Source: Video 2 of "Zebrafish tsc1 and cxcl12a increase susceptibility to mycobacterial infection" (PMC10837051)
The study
The authors infect zebrafish embryos with Mycobacterium marinum, a natural fish pathogen, lower the level of miR-126 or of candidate downstream genes, and examine bacterial burden, immune cells and cell death.

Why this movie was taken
It follows macrophages around a local infection in a live embryo with miR-126 knocked down (label in frame: "miR-126 knockdown"); a separate movie shows a control embryo. Knockdown was by antagomiR injected at the single-cell stage. At about 1.5 days post fertilisation, bacteria were injected into the trunk, a site chosen to be away from the caudal haematopoietic tissue. Magenta: macrophages, from the Tg(mfap4:turquoise) reporter. Green: fluorescent M. marinum. Single panel, embryo mounted in agarose at 28°C. The printed clock, in hours:minutes post infection (hpi), runs from 00:00 to 23:51 over 388 frames, so about 3.7 min per frame if evenly spaced. Scale bar 100 µm.

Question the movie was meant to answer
With miR-126 reduced, how are macrophages distributed relative to the bacteria over the first day of infection, and does this change with time?

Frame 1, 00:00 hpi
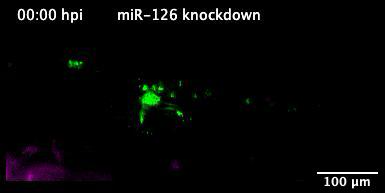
The system is an embryo's innate immune response to a local mycobacterial deposit. At about 1.5 days post fertilisation there is no working adaptive immunity, so defence rests on macrophages and neutrophils, of which only mfap4-reporter macrophages are labelled. In zebrafish, macrophages normally sense microbial products, chemokines and damage signals, crawl in and engulf M. marinum. They may kill it, but they can also shelter its growth, carry it elsewhere and gather into early granulomas. miR-126 is best known as an endothelial microRNA that tunes vascular and signalling genes; the movie asks how macrophages are distributed around the bacteria when it is reduced.

At the clock's start the bacteria are essentially alone. They form a dense deposit about 30 µm across, with streaks, small satellites and a separate cluster over 100 µm away. M. marinum divides over hours, so this pattern probably reflects injection, with fluid spreading bacteria along tissue planes. One faint macrophage-sized signal lies roughly 115 µm from the main deposit, and none clearly touches it. The broad, diffuse reporter-channel signal at the edge of the field could be macrophages out of focus or yolk autofluorescence. Sparse macrophages are expected this early, so this is a baseline rather than evidence of a knockdown effect.

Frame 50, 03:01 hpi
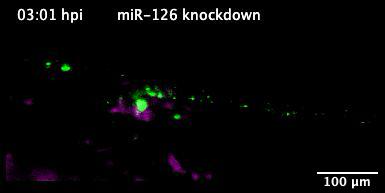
Macrophages have found the infection and begun to gather on it. A small reporter-positive patch touches the deposit's edge within the first 10 to 40 minutes, perhaps a single process or scout cell; by about 1 hpi it is macrophage-sized and by 1.5 hpi it is clear. By 2 to 3 hpi, several macrophages lie along one side and flank of the deposit, mostly the side facing the distant macrophages, and they begin to overlap its edge. They are probably following bacterial products, wound signals from the needle and chemokines from the first responders. Other macrophages keep changing shape and position about 100 µm away, so recruitment is selective or still under way.

The bacteria are also being repackaged. Within about 10 minutes one loose streak shortens into the deposit and the other rounds up into a spot that then persists, too fast for growth or killing, so relaxing fluid, drift or quick capture is likelier. From about 01:28 a macrophage beside the deposit holds small bacterial specks, probably ingested. Later the deposit resolves into a rounded, roughly 20 µm mass against the macrophages, and the separate cluster draws into two compact bodies. Phagocytosis would explain this, by macrophages or unlabelled neutrophils, but overlap alone does not prove uptake. Early recruitment clearly occurs with miR-126 reduced; whether it is altered needs the control.

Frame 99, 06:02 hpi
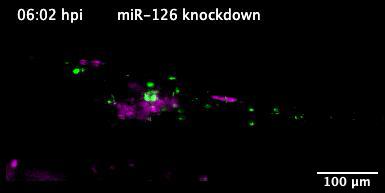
Recruitment has moved from first contact to accumulation. Macrophages now form a patch about 100 µm wide, still mostly on one flank. Reporter signal overlaps part of the main bacterial mass from the start of this interval, roughly half of it between 03:10 and 03:45, and bridges intermittently over the far side around 05:00 before drawing back. One elongated macrophage seems to cover roughly 100 µm toward the deposit between 03:01 and 04:00, about 1.7 µm/min and fairly direct, as expected for chemotaxis. So macrophages can migrate well with miR-126 reduced. Not all are held there: by 05:33 a bright, stretched macrophage lies along the trail of scattered bacteria, possibly patrolling or collecting them.

The loose bacteria beside the deposit have given way to a few compact bodies, while the main mass becomes lobed but persists, suggesting packaging into phagocytes more than clearance. The separate cluster shifts about 30 µm toward the deposit between 03:45 and 04:00 while the deposit barely moves, so a phagocyte may be carrying it, perhaps an unlabelled neutrophil. Macrophages are close to it by 06:02, without clear overlap.

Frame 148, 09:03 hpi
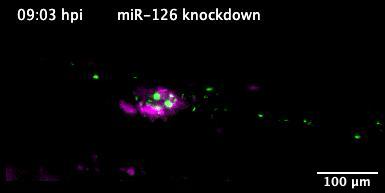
The macrophages have changed from a one-sided crowd into a compact aggregate around the bacteria. At 06:02 they lay mainly along one flank; from about 07:25 reporter signal also covers most of the opposite side, and by 09:03 an oval about 80 µm long encloses the main bacterial mass. Within it, that mass separates into two rounded bodies about 20 µm apart, with small bacterial spots overlapping reporter signal. Bacteria have probably been divided among phagocytes, though overlap in depth or unlabelled neutrophils could contribute. This resembles an early granuloma-like cluster, without obvious clearance.

Recruitment is not universal. What appears to be the same stretched macrophage travels away along the bacterial trail, about 250 µm between 06:02 and 07:31 (nearly 3 µm/min), and leaves the field with bacteria still scattered behind it. Ahead of it, a bacterial spot without reporter moves about 150 µm outward between 06:06 and 06:24 (about 8 µm/min) and then stops; M. marinum does not swim, so an unlabelled phagocyte probably carries it. The separate bacterial cluster is touched briefly by a small macrophage or process around 06:10 and again near 06:54, but keeps no lasting overlap. It creeps about 30 µm toward the deposit; the deposit shifts the same way, so growth or drift may explain some of this.

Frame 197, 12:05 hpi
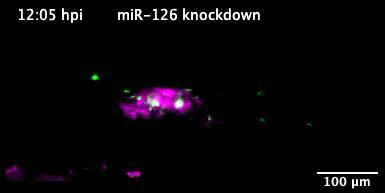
The macrophages are still being recruited while the aggregate grows and reorganises. A stretched macrophage enters along the bacterial trail by about 09:20, and what looks like the same cell moves to the aggregate's edge by 10:36, covering over 250 µm at about 3 to 4 µm/min. A small bacterial speck stays within it as it travels, so it is probably infected and brings bacteria to the main focus. Whether it is the cell that left earlier is unknown, but migration back toward infection clearly remains possible with miR-126 reduced. The flanking macrophage also merges with the group, which now spans about 135 µm.

Inside, the two bacterial bodies separate steadily from about 20 to 40 µm and increasingly overlap reporter signal. They are probably inside different macrophages that are shifting as the aggregate spreads, though depth overlap remains possible. Neither shows clear clearance.

Trail bacteria are fewer, but the spots change position and briefly reappear around 11:35, so transport, perhaps by unlabelled neutrophils, or focus may explain this as well as killing. The separate cluster stays put without lasting macrophage contact: recruitment remains focused on the main deposit.

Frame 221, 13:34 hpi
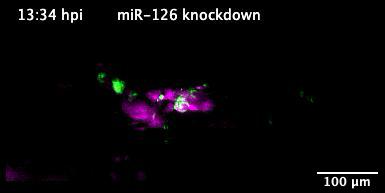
The aggregate loosens, and one of its two bacterial bodies comes out. Until 12:49 the body nearer the separate cluster sits within macrophage signal. It then breaks up: bacteria pass about 25 µm to the aggregate's flank, where a small bare bacterial spot already lies, and by 13:03 they form one mass there while only a dim remainder stays behind. By 13:22 that mass has moved about 30 µm farther and lies close to the separate cluster. A small reporter-positive piece holding its own bacterial speck goes ahead of it from 13:07 and overlaps one end of it from about 13:18, so a macrophage may be drawing it out. An unlabelled neutrophil, or release from a dying macrophage, is also possible.

The macrophages separate into two lobes with a gap between them. The remaining body stays in its lobe; its granular, broader look at 13:34 comes with a focus change across the field.

On the trail, one bacterial spot without reporter travels outward about 190 µm between 12:30 and 12:56, about 7 µm/min, while a second shuttles about 65 µm inward and then 90 µm outward by 13:22. M. marinum does not swim, so transport by unlabelled phagocytes is likely.

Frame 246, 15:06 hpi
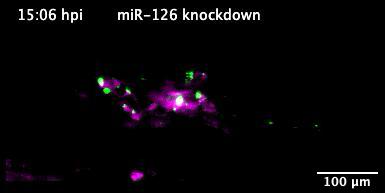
Macrophages now extend to the separate bacterial cluster that they had largely bypassed. Reporter signal appears beside its two bodies at 13:40 and persists, with overlap shifting between the bodies, so this is contact or partial uptake rather than proven engulfment. The nearer macrophage lobe breaks up into a thin string of small reporter-positive pieces carrying bacterial spots. Infected macrophages may be dispersing or fragmenting as they die; no death marker separates these.

The other lobe stays as an aggregate roughly 100 µm long around one persistent, compact bacterial body, so there is retention without obvious clearance. That body alternates between granular and compact as focus changes.

The shuttling bacterial body on the trail turns back and travels inward without reporter, about 180 µm from 13:34 to 14:51 at 2 to 3 µm/min, to the edge of the aggregate. An unlabelled phagocyte, perhaps a neutrophil, probably carries it, so bacterial traffic runs both ways.

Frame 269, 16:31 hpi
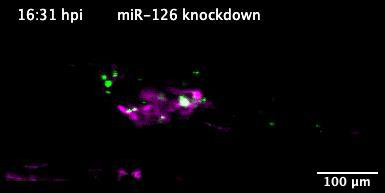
Macrophages consolidate around the main bacterial body while cover of the separate cluster proves temporary. Reporter overlaps half or more of that cluster's main body from about 15:13 to 16:23, the strongest engagement it has had; at 16:27 the overlap falls abruptly and by 16:31 almost all is gone, leaving several bare bacterial bodies. Meanwhile the lower part of the string becomes a bright, elongated, bacteria-bearing macrophage continuous with the main aggregate, which now spans about 140 to 150 µm. Macrophages probably withdrew or were redirected by stronger signals there. However, the whole group changes appearance in the same frame, so a focus shift probably exaggerates both the loss and the consolidation. This weakens my earlier suggestion that the string was dying fragments.

Beneath the aggregate, a bacterial spot without reporter at 15:21 overlaps macrophage signal by 15:36 and lies within the group by 16:31, consistent with uptake. The main body stays compact and bright, so macrophage gathering still brings no obvious clearance.

Traffic continues: a faint macrophage signal, probably one cell, travels outward along the trail, about 175 µm from 16:02 to 16:31 (roughly 6 µm/min), passing remaining bacterial spots.

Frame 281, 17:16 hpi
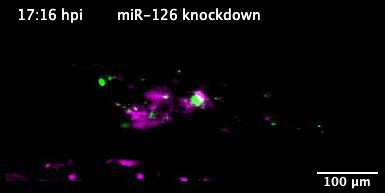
The aggregate divides, and its main bacterial body leaves with a small macrophage escort. That body moves about 20 µm away from the larger group between 16:31 and 17:01, then stops; a reporter-positive bridge thins at 16:53 and a gap follows. Macrophage signal moves with it, so one or a few infected macrophages are probably carrying it, although tissue drift could contribute. By 17:16 reporter forms an incomplete rim around bright bacteria, leaving complete uptake unproven. The consolidation I described at 16:31 was therefore temporary.

The larger group keeps several small bacterial spots, one of which passes from its edge to just outside by 17:01, consistent with bacteria being shared among cells or released. The separate cluster stays largely uncovered.

On the trail, a reporter-negative bacterial spot travels inward about 70 µm between 16:53 and 17:08 (over 4 µm/min), again suggesting an unlabelled carrier. Far from the infection, reporter-positive bodies lengthen and shift, which favours macrophages over yolk autofluorescence there, yet none visibly joins the infection.

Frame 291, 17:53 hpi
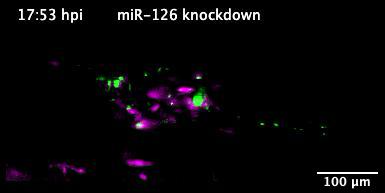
The aggregate is breaking into separate macrophages rather than rebuilding around its main bacterial body. The larger group opens into smaller reporter-positive bodies around a gap. Macrophage signal bridges back to the main body by 17:23, and a compact, elongated macrophage lies beside it from 17:27, so the split I described at 17:16 was incomplete. The main body stays put and bright, but its reporter overlap shrinks to one side. Its escort may be shifting around it or losing hold, though depth could contribute.

At the group's base, a bacterial body brightens, probably partly through focus. From 17:27 to 17:53 it moves roughly 20 µm toward the group's outer edge with macrophage signal, consistent with an infected cell carrying it.

A rounded macrophage touches the separate cluster from about 17:33 to 17:41 but is gone by 17:45, leaving several bacterial bodies. A flank bacterial spot disappears as the cluster gains these, so it may have been carried there.

Another faint macrophage apparently travels outward along the trail at about 6 µm/min and leaves: motility is intact, but bacterial contact does not always retain macrophages.

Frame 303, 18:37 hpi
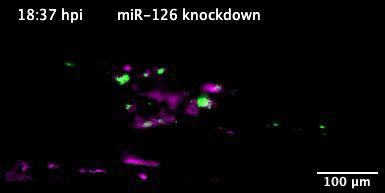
Macrophages are holding or re-engaging bacteria even without a compact aggregate. The elongated macrophage beside the main bacterial body overlaps bacterial signal from 18:07, then crosses past that body to its far side, about 45 µm in 44 minutes and mostly after 18:15. It has probably taken up a small neighbouring bacterial spot, though overlap in depth remains possible. The main body hardly moves, stays bright and keeps a partial reporter rim, so its escort is rearranging rather than losing hold, as I suggested at 17:53.

In the larger group, macrophages stretch and partly reconnect around a persistent gap, while the infected cell at its base stays put with its bacteria.

The separate cluster divides: one reporter-negative bacterial body moves outward, about 50 µm overall, perhaps in an unlabelled phagocyte. The rest gathers into one compact mass by 18:30, when macrophage signal returns close by with limited overlap. Distant macrophages keep changing shape without joining, so engagement remains local and uneven.

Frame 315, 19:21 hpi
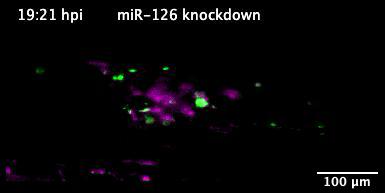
Macrophages in the larger group draw back together while bacteria are redistributed around them. The gap seen at 18:37 largely fills by 19:21, yet the main bacterial body stays outside the group, bright and nearly stationary, with reporter overlap shifting around its edge. Contact is being renewed without obvious clearance.

The elongated macrophage beside that body loses its bacterial overlap by 18:52 and moves about 30 µm away. Meanwhile a reporter-negative bacterial spot appears at its tip at 18:44 and seems to travel over 50 µm outward by 18:52 (about 7 µm/min). This weakens my idea that it had engulfed the spot; transfer to, or transport by, an unlabelled neutrophil is possible.

The separate cluster loses its compact form: two bodies remain, while another piece travels about 40 µm from 18:59 to 19:14 and reaches the group's flank, again without clear reporter. At the group's base, the bacterial body dims and loses most reporter overlap, so its macrophage may have released it or died, though focus could explain this.

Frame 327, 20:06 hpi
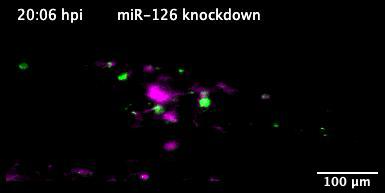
Macrophages in the larger group concentrate into one compact mass while the looser cells around it thin out. The broad, dim reporter signal still present at 19:44 gives way by 19:51 to an intense body, roughly 40 µm long at 20:06. That is large for one rounded macrophage, so several are probably packed together, although one cell entering focus could contribute.

At the group's base, a bacterial body shifts about 20 µm inward, and by 19:58 lies against this mass with renewed reporter overlap. This weakens my suggestion at 19:21 that its macrophage had released it or died.

The main bacterial body stays outside, bright and nearly still, with its reporter rim reduced mainly to a cap. The elongated macrophage returns beside it, overlaps a bacterial spot at 19:51, then stretches out: another brief contact.

Beyond the separate cluster, the detached bacterial body moves back and forth by about 40 µm without reporter, favouring an unlabelled motile carrier. A macrophage also appears between group and distant cells, but stays put.

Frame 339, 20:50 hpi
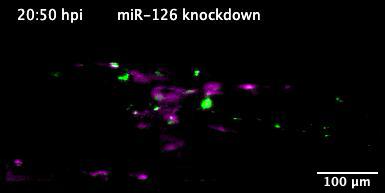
The compact macrophage mass opens out again, so the concentration I described at 20:06 was temporary. It lengthens by 20:13, divides into dimmer lobes by 20:28 and becomes a ring roughly 50 µm across around a gap by 20:50. This favours several packed cells spreading apart, although one large cell flattening or leaving focus could contribute.

The bacterial body beneath it seems to divide around 20:35. A diffuse part moves into reporter signal at the ring's edge, while a compact spot stays outside, consistent with partial uptake. The main body remains bright and still. The cap beside it becomes a macrophage about 30 µm across, yet reporter over the body itself falls from about a quarter at 20:06 to almost none by 20:46: the cell lies against the bacteria without engulfing them.

The separate cluster is now engaged from two sides. A small bacterial body at its outer edge, overlapping reporter throughout, is probably inside a macrophage, and reporter signal from the group reaches the cluster's larger bodies by 20:43 with little overlap. Another macrophage edges outward by about 40 µm. The detached bacterial body beyond the cluster returns about 55 µm toward it without reporter, again suggesting an unlabelled carrier.

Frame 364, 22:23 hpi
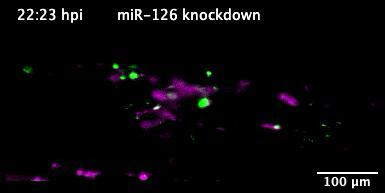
Macrophages in the larger group re-pack and reconnect with the main infection focus, while individual cells leave it. The ring breaks up by 21:20, gathers into two rounded masses at 21:35, and by 22:23 a broad reporter-positive band runs from the group to the main bacterial body. The gap was therefore probably space between moving cells. The macrophage beside the main body leaves a thinned cap by 21:20, when a cell lies about 45 µm away, and reporter never covers more than about a third of the body. Granular bacterial signal in the thinned cap may mean partial uptake, but the main body stays bright.

The separate cluster holds macrophages for longer than before. Its outer bacterial body stays overlapped by reporter until about 22:14, then is nearly bare by 22:23, so it was probably inside a macrophage that left, died or shifted in depth. A macrophage also rests against the inner bodies for over an hour with little overlap, until the cluster is rearranged into three rounded bodies by 22:23. The detached reporter-negative body still shuttles back and forth, supporting an unlabelled carrier.

On the trail, a bacterial spot that stayed still and bare through 22:08 has a stretched macrophage on it at 22:23, overlapping at one tip, which could be capture or only passage. The macrophage edging outward continues slowly, about 70 µm overall.

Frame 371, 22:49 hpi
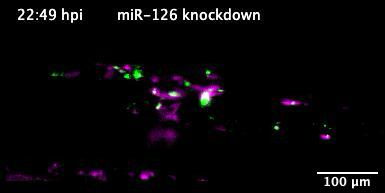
Macrophages re-engage the main bacterial body as the band beside it resolves into separate cells. That body draws out toward the band by 22:34, and reporter overlaps about half of it by 22:45 and more by 22:49, stronger contact than the small rim at 22:23 and consistent with partial uptake, still without clearance. Several macrophages now show discrete bacterial bodies, probably ingested, although sharper focus from 22:41 may simply reveal them. Meanwhile a diffuse macrophage mass leaves the group's lower flank, shifting about 30 µm by 22:34 and then stopping.

On the trail, the stretched macrophage only passes over the bacterial spot it met at 22:23 and leaves it behind. It travels roughly 90 µm to the outer bacteria by 22:41 (about 5 µm/min) and stays there, with some bacterial overlap by 22:49. It may be sampling deposits before engaging one.

The shuttling bacterial body returns about 65 µm toward the separate cluster by 22:45, then turns outward with faint reporter beside it. A macrophage may be meeting its carrier, or may itself be carrying it.

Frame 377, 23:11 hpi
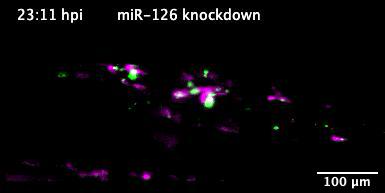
Macrophages strengthen their hold on both infection foci, and an infected cell appears to link them. One bacteria-bearing macrophage leaves the group's flank at 22:49 and reaches the separate cluster by about 23:00, roughly 45 µm at 4 µm/min. There, bacteria previously almost bare gather into a main body and increasingly overlap reporter, consistent with partial uptake.

At the main focus, reporter wraps the bacterial body more fully until about 23:03, but by 23:11 its rounded tip protrudes bare again: engulfment still stalls. A neighbouring infected macrophage draws up to it. An elongated bacterial spot meets that cell's tip at 22:56 and then disappears into it, probably by uptake; from 23:07 another lies between the two cells, perhaps released or handed over.

The macrophage I said stayed at the outer bacteria moves on about 20 µm, taking a small overlapping spot and leaving others behind. The shuttling body separates from its reporter neighbour, favouring an unlabelled carrier.

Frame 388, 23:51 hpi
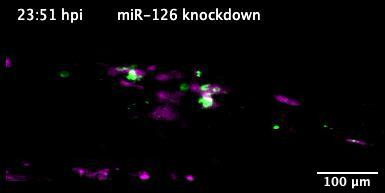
Macrophages loosen their hold on the main focus, then partly renew it as bacteria are added. Reporter over the main body thins sharply between 23:26 and 23:37, so the strengthening I described at 23:11 was temporary. Meanwhile, bacteria at the tip of the neighbouring macrophage separate from it, move about 25 µm and join the main body by 23:51, when overlap increases again. This favours transfer between cells, though a faint reporter-positive process may have carried them. Other macrophages spread dimly between the two foci; the separate cluster stays partly covered.

On the trail, the outermost macrophage moves out, back and out again by about 40 µm with bacterial signal throughout, strong evidence that it carries its bacteria. A newcomer stops about 60 µm from the detached bacterial body, then retreats.

After a day, macrophages with reduced miR-126 still migrate and engage bacteria, but contact keeps turning over without obvious clearance. Only the control can show whether this is altered.

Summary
Macrophages defend this embryo by migrating to bacteria, engulfing them and clustering around them, but the same cells can shelter or spread *M. marinum*. At 00:00 the bacteria lay almost alone. Macrophages touched the main deposit within the first hour, accumulated on one flank through 06:02 and enclosed most of it by 09:03. At 12:05 the aggregate spanned about 135 µm, with both bacterial bodies overlapping reporter. Macrophage area around the infection rose from about 400 µm² to 5,300 µm² at 13–16 hpi, then settled near 4,000–4,500 µm².

From 13:03 a bacterial body lay outside, and the aggregate loosened, partly re-formed by 16:31, then divided around 17:00. By 17:53 it was mostly separate macrophages, which kept packing and spreading. The main bacterial body was almost bare at 20:50 and largely covered again at 23:51. The separate cluster, largely bypassed until 13:40, was covered by macrophages until 16:23, and one of its bodies again from about 20:00 to 22:14. Bacteria moved along the trail with and without reporter. Bacterial area dipped by about a third at 8–10 hpi and was back near its starting value at the end: contact turned over repeatedly without lasting clearance.

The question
Partly. In this knockdown embryo, macrophage distribution clearly changes: almost no contact (00:00), gathering on one side (03:01–06:02), a compact aggregate around the main deposit (09:03–12:05), then looser, more scattered cells with intermittent contact (17:53, 20:50). At 23:51 macrophages partly cover two foci, while others lie along the trail or far away.

The control embryo behaves differently. Macrophages already touch its bacteria in the first frame, form only small, short-lived groups and mostly occupy about 500–1,000 µm², rising in the last hour; bacterial area falls from about 630 to 200 µm². So far more macrophages gather in the knockdown. But its deposit began more than twice as large and persisted, and from 6 hpi macrophage area per bacterial area is broadly similar in both (about 2 to 6). The excess may therefore follow bacterial load, altered signalling or both. In mouse gut, epithelial miR-126 restrains macrophage recruitment by lowering CXCL12 [PMC9533691], so the second is plausible. Tail-wound movies show macrophages gathering in both control and knockdown embryos, so recruitment in general is intact. These are single embryos, overlap does not prove uptake, and depth, focus or display scaling affects apparent contact and area.

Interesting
1. Bacteria travel without macrophage reporter, inward and outward (06:06–06:24; 12:30–12:56; 13:34–14:51; 16:53–17:08), at roughly 2–8 µm/min. Neutrophils may be spreading or delivering them; in zebrafish fungal infection, neutrophils hand ingested spores to macrophages [PMC6746390]. Directed motion is fairly certain, the carrier is not. Image a neutrophil reporter alongside, then deplete neutrophils.

2. The main bacterial body stays bright and rounded while its reporter cover repeatedly grows and thins (17:16–23:51), from almost none to nearly complete. It may be too large to engulf, or lie within a dead or unlabelled cell. The turnover is moderately certain, the cause a guess. Use a membrane marker, a death dye and high-resolution z-stacks, with bacterial burden measured.

3. Macrophages largely bypass the separate cluster for over 13 hours while crowding the main deposit over 100 µm away. Deposit size, needle damage or signals from first responders may set priority. The delay is fairly certain, though brief touches occur near 06:10 and 06:54 and unlabelled phagocytes could have reached it earlier. Inject paired deposits of different doses in control and knockdown embryos, add needle-only wounds, and block chemokine receptors.

